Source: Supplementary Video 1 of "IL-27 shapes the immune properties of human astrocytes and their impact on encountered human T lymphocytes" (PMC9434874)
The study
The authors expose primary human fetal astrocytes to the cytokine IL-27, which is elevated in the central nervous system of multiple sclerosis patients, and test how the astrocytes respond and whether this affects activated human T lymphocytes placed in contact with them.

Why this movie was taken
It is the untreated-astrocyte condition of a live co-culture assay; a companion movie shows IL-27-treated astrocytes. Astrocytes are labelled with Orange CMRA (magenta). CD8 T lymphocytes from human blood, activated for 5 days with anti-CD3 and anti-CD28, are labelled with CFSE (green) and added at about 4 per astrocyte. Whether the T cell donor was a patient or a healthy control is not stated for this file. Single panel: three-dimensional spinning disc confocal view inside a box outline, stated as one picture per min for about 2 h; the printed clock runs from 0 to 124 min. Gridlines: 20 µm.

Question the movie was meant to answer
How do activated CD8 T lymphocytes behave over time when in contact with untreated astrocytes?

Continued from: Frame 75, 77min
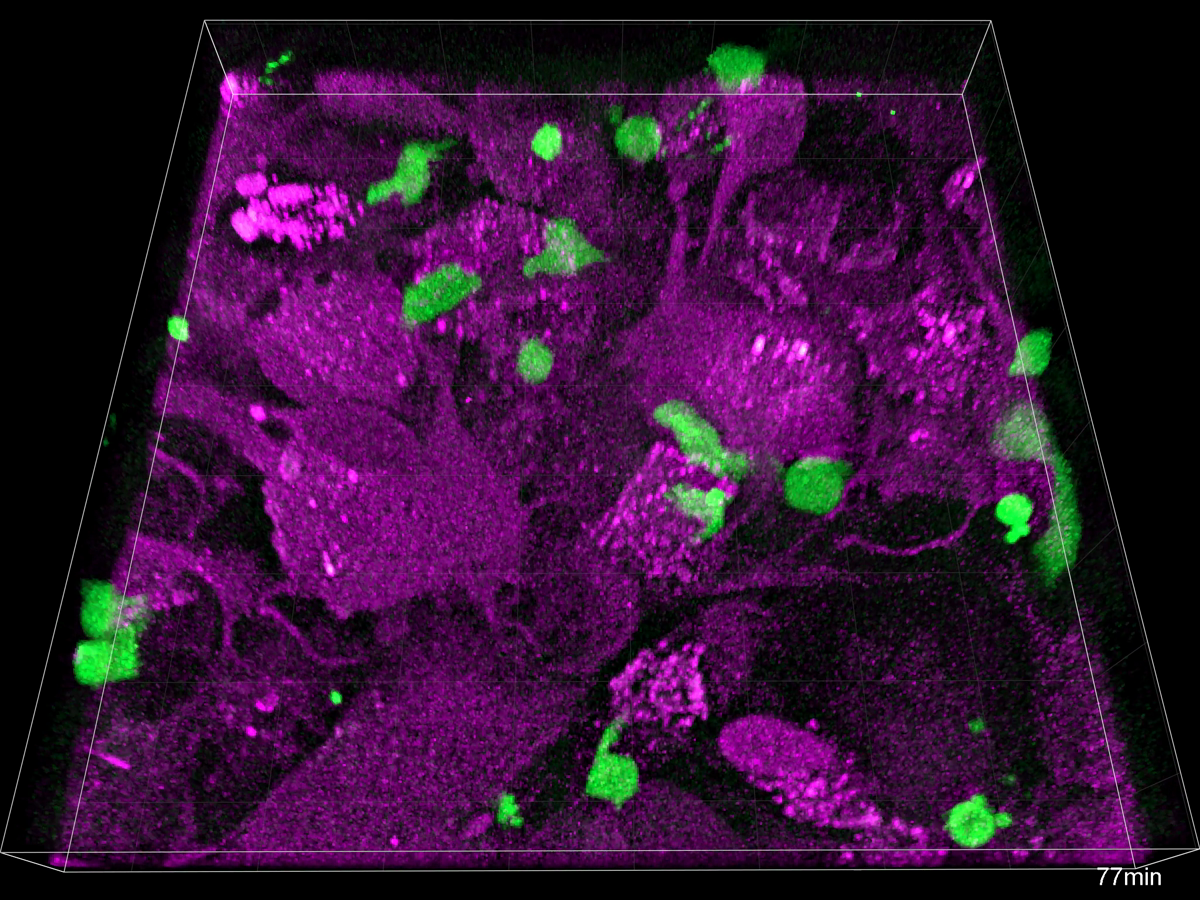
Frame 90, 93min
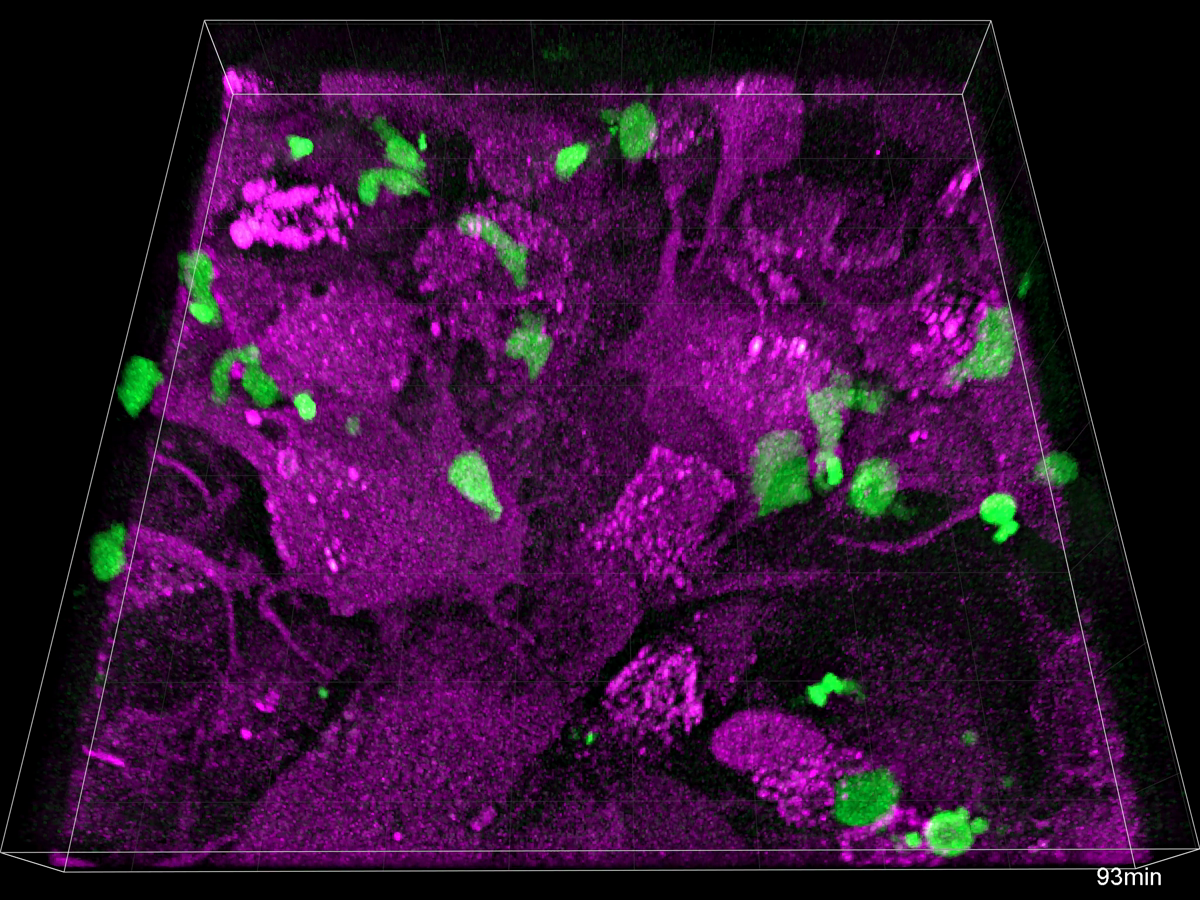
The CD8 T cells again alternate fast travel with slower stays. One of the pair at the field's edge breaks away by 79 min and reshapes as it runs to the flat astrocyte by 82 min. It then slows along the margin of the large branched astrocyte from about 85 to 90 min and advances over it by 93 min, having paused without arresting.

The T cell below the granular astrocyte withdraws its probing arm at 78 min and then changes form. A dim, broad lobe appears beside its bright compact body at 79 min, and by 80 min the outline has roughly doubled while most of it is dim, with bright remnants behind. CFSE looks dimmer where a cell thins, so it has probably flattened into a narrow space, perhaps beneath an astrocyte edge as T cells can do on human astrocytes (PMC8100528). It reaches the oval astrocyte's far end by 86 min and stays there at least seven minutes. The T cells on the square astrocyte leave it by 88 min and gather on the central astrocyte's edge, where their lobes separate again by 93 min.

A small CFSE body crosses the open gap without a labelled T cell, changing shape at about 9 µm/min. That is crawling speed, so a small cell or motile T cell fragment is likelier than drift. Similarly prepared cultures contained few microglia (PMC8100528), which makes carriage by one less likely but not impossible. Astrocyte bodies remain in place and intact.

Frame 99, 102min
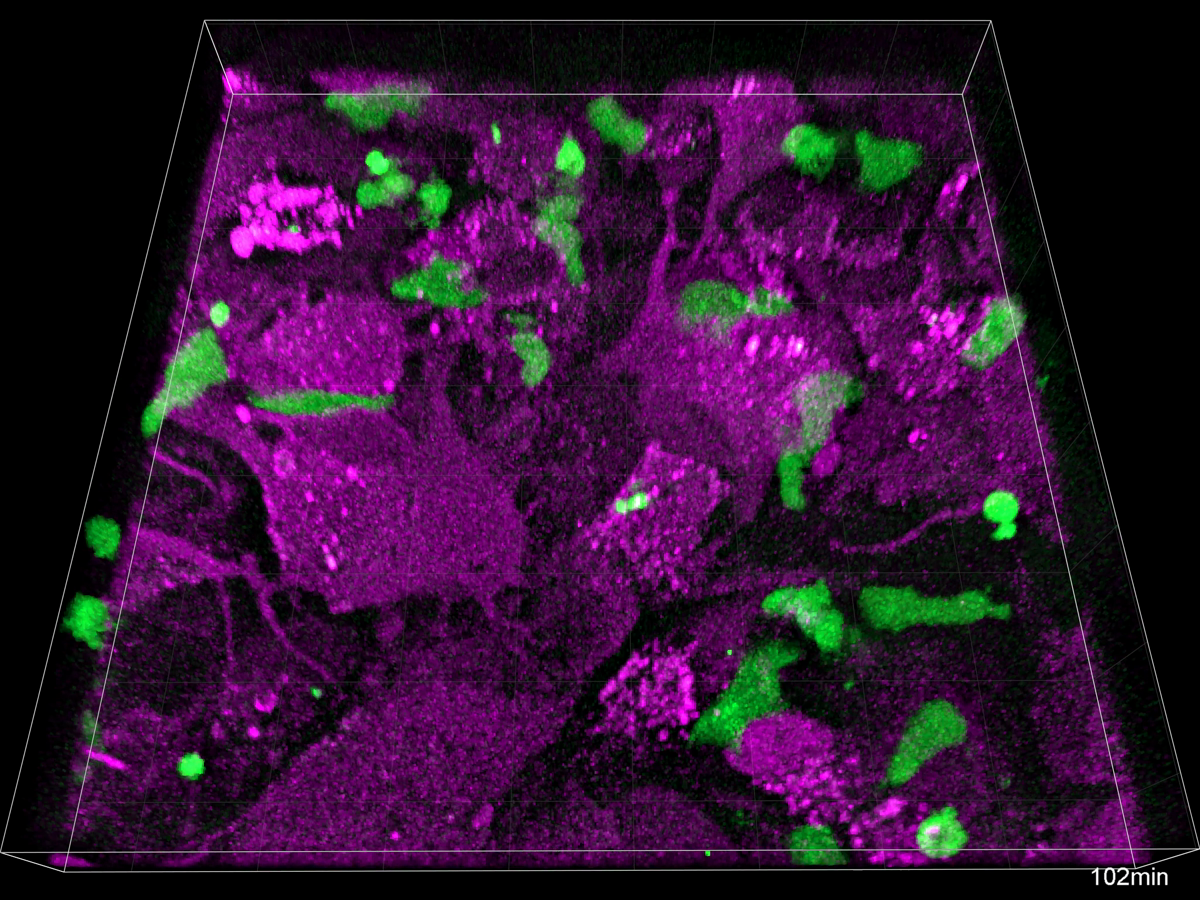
The CD8 T cells still alternate fast crossings with holding, and their turns show how: the front redirects first and the rear follows. A T cell stretched below the small budded sphere at 98 min bends by 99, pushes its front almost at right angles into the open gap by 100, and is straight by 102. Actin probably built a new front at one side while the anchored tail was drawn round later. As a T cell touches that sphere at 96 min, the sphere shifts outward and is back by 98, strengthening the case for an elastic tether.

The T cell on the large branched astrocyte crosses to the square one by 100 min. Several gather around the oval astrocyte, then separate by 102, leaving it intact. One cell does not go: a T cell at the oval astrocyte's far end, probably the one there since 86 min, keeps reshaping within about a cell length or two. At the central astrocyte's edge, another keeps one narrow foot in place from 95 min while its body stretches over the astrocyte and shortens again, the pattern called dancing on human astrocytes (PMC8100528).

One T cell lies as a thin strip along the border between two astrocytes, perhaps guided by the seam. The small CFSE body exits the gap, still reshaping, as motile cell fragments might.

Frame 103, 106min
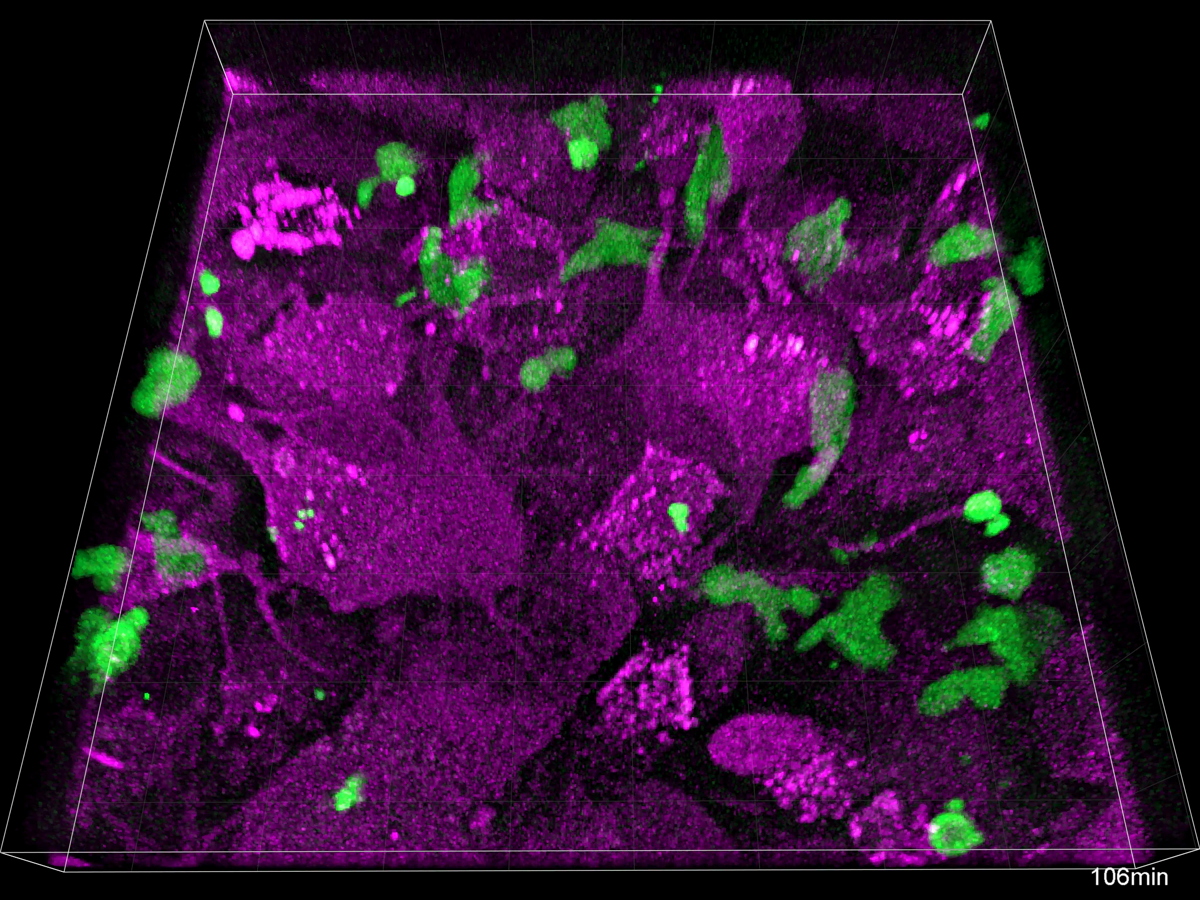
The CD8 T cells crowd together and part again around the oval astrocyte, most still without arresting. At 103–104 min two merge into one many-armed outline. By 105 min the arms have resolved into separate forked cells, so this was probably overlap plus competing actin fronts. Meanwhile a T cell spreads over or under the granular end of the oval astrocyte at 104 min, then appears to pull off with a tail pointing back. By 106 min the astrocyte is uncovered and intact. The T cell holding near that astrocyte's far end probably stays in the same patch throughout, though the crowd makes its identity uncertain at 105–106 min.

The T cell on top of the central astrocyte crosses to its narrow neck and stretches along it by 106 min, strengthening the case for a guiding track. Its neighbour keeps the same foot at that astrocyte's edge while its body compacts and elongates, so protrusion continues around a fixed attachment. The thin strip has left its seam by 104 min, so any guidance there was brief.

One small CFSE body moves steadily onto a flat astrocyte without a labelled T cell, while another wanders and reshapes on the square astrocyte. Motile fragments or cargo of unlabelled cells both remain possible.

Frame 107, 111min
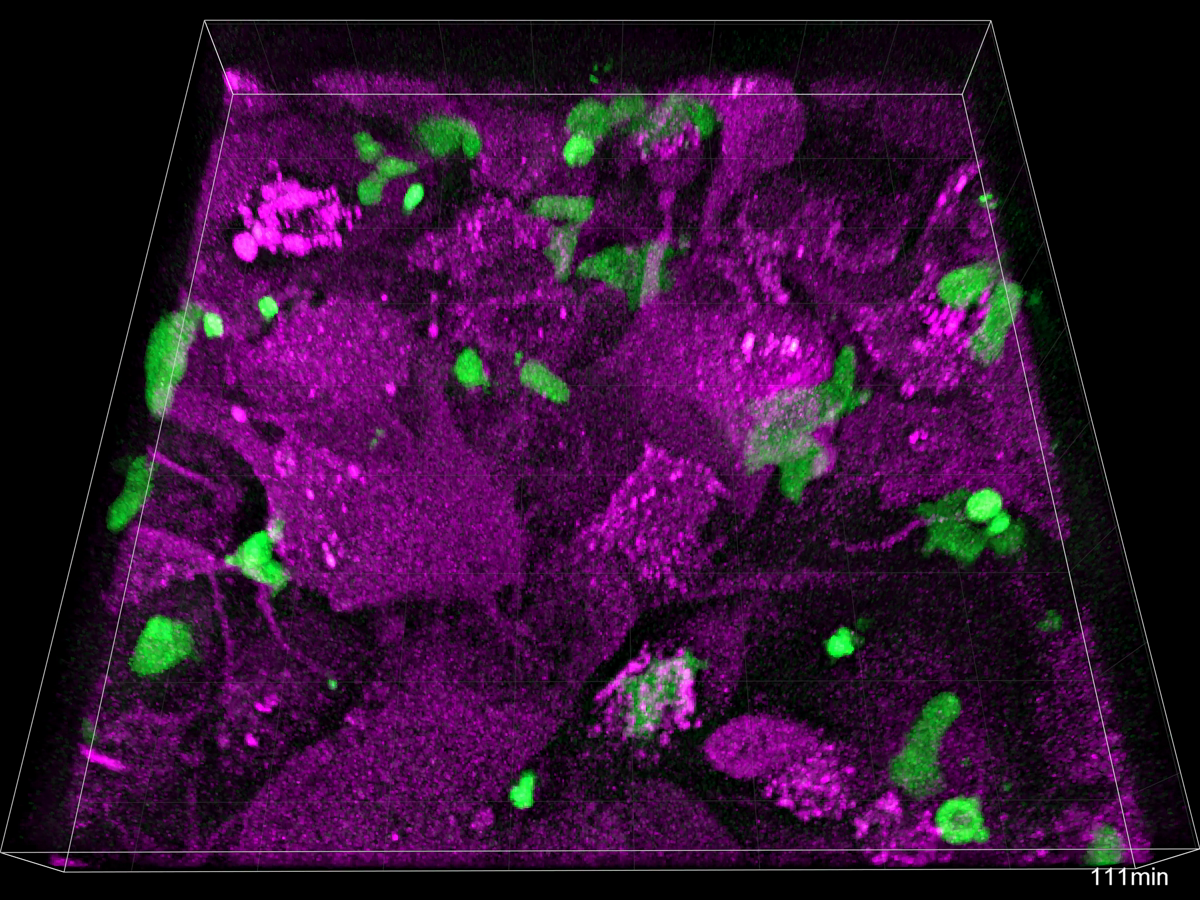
Most CD8 T cells disperse from the oval astrocyte within about three minutes, but one keeps its patch near that astrocyte's granular end, flexing without leaving. Another takes up a broad contact elsewhere: it reaches the granular astrocyte by 109 min and by 111 min lies interleaved with it. This repeats the opening arrangement, which proved reversible, so spreading over the astrocyte or crawling beneath it is likelier than engulfment. Another slips under the small budded sphere and spreads there, and a long one leaves the field.

At the central astrocyte's edge, a second T cell arrives from behind at 108 min and joins the one lingering there, whose foot has not moved. By 111 min they form a broad many-armed outline over its margin, probably overlap plus competing fronts. The T cell on the narrow neck moves onto the astrocyte behind, but another crosses that neck sideways, so it does not constrain every route.

Two small CFSE bodies travel independently for five minutes, one leaving the square astrocyte for the open gap. Both head broadly the same way, so some drift is possible, though the stationary bodies elsewhere favour active movement or transport by unlabelled cells. Astrocyte bodies remain intact and nearly still.

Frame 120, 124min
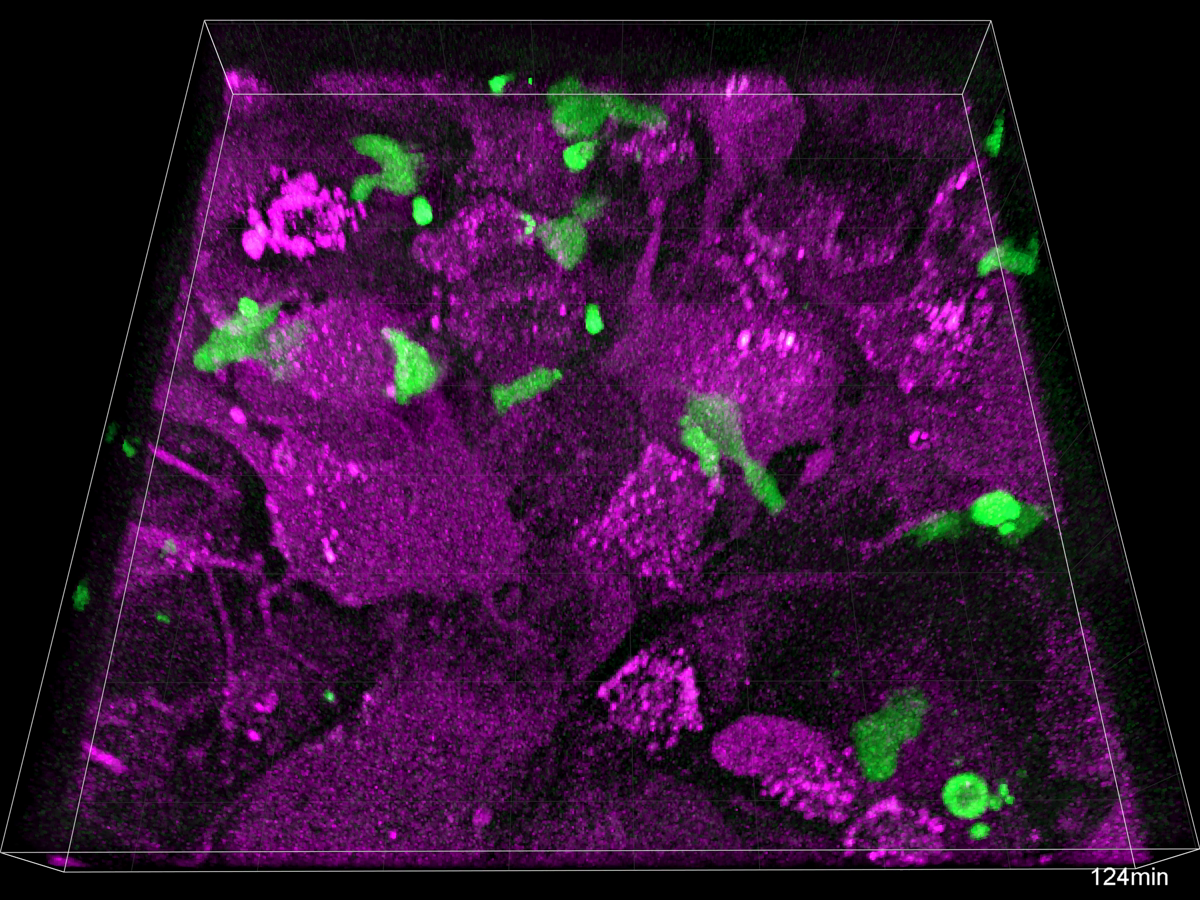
The CD8 T cells end as they began, with some scanning untreated astrocytes and others holding stable contacts. The T cell interleaved with the granular astrocyte slides off by 115 min, so that contact was also reversible. Another overlaps the densely granular astrocyte farther back at 120 min and is clear two minutes later, both astrocytes remaining intact. A bright T cell leaves the thin processes, crosses a large flat astrocyte by 115 min and reaches the oval one by 120 min. At 122–123 min a T cell stretches along the fine process, perhaps using it as a track, to the small budded sphere.

The T cell near the oval astrocyte's granular end still holds its patch at 124 min, about 38 min if it is one cell, extending and retracting but moving only 10–20 µm. At the central astrocyte's edge the many-armed outline splits by 115 min, supporting overlap, and a forked T cell is there at 124 min with its thin extension perhaps still anchored. Farther back, a compact cell that kept one site for most of the movie elongates by 124 min and slides off it, while another bright compact cell never leaves.

The larger budded sphere remains a CFSE ring among beads, probably dying but not visibly lysed. Astrocyte bodies have shifted only about 2–12 µm over two hours. Only the companion movie can show whether IL-27 alters this baseline.

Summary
Activated CD8 T cells use a nearly stationary layer of fetal astrocytes in several ways at once. Many scan: they are polarised at 0 min, travel at roughly 8–20 µm/min, probably by pushing actin ahead and contracting behind, and leave each astrocyte intact within minutes, including cells that looked interleaved with the granular astrocyte (0–5 and 109–115 min). T cells crowd and part within minutes (17–25, 30–34, 57–61 and 103–111 min), so merged outlines were contact or overlap, not fusion. Others swing around an anchored end: one between the oval and granular astrocytes (45–52 min) and one with a fixed foot at the central astrocyte's edge (about 95–115 min). Others stay in one patch: one on a small granular astrocyte for about 40 min before leaving at 53 min, probably one near the oval astrocyte for about 38 min (86–124 min), and compact cells farther back that hold for most of the movie. The larger budded sphere blebs, becomes a CFSE ring by about 73–77 min and is probably dying. Astrocyte bodies survive and shift only about 2–12 µm in two hours, while the central astrocyte shortens its lower processes to a stump by 34 min.

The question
On untreated astrocytes, activated CD8 T cells show neither uniform scanning nor general arrest, but a mixture of fast crossing, tethered swinging and stable holding, with no visible astrocyte killing. The movie shows this clearly as a description: release after contact at 5, 34, 61 and 115 min, and holding at 13–52, 65–77 and 86–124 min. The mixture matches the scanning, dancing, poking and round behaviours reported for human CD8 T cells on untreated astrocytes, where about 23% scanned and 17% were round (PMC8100528). It answers only partly in quantitative terms, because one-minute sampling, overlap and exits from view make identities and contact times uncertain. It cannot show which molecules mediate contact, whether T cells pass above or beneath astrocytes, or whether astrocytes cause the motility without an astrocyte-free control. In the companion IL-27 movie, T cell outlines overlap themselves more from one minute to the next (about 54% against 33% here), suggesting more holding there; with one field each, this is only a hint.

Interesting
First, an attached end can outlast the cell's direction. The long cell's thin end regains its bulk at 13, 21 and 27–30 min, and another T cell keeps its foot at the central astrocyte's edge for about 20 min while its body swings. I am fairly sure of the behaviour but not of the mechanism. In related co-cultures with IL-1β-inflamed astrocytes, blocking MHC class I reduced poking (PMC8100528). Imaging F-actin and calcium every few seconds, with LFA-1 or MHC class I blockade, would separate adhesion from antigen-receptor contact.

Second, small CFSE bodies travel and reshape without a labelled T cell (87–93 and 106–111 min), one at about 9 µm/min. They could be motile T cell fragments, small T cells or cargo of unlabelled cells; the movement is clear, the source uncertain. Similarly prepared astrocyte cultures were largely free of microglia (PMC8100528). Membrane and nuclear dyes, a phagocyte marker and inert beads to measure drift would separate these.

Third, the small budded sphere appears tethered to a thin astrocyte process. T cells push it several micrometres, the process's tip follows at 65 min, and the sphere springs back at 96–98 min. The astrocyte might be holding an unhealthy T cell, perhaps before clearing it; I am moderately sure of the tether and unsure of its purpose. Annexin V with high-resolution imaging, or cutting the process with a laser, would test this.

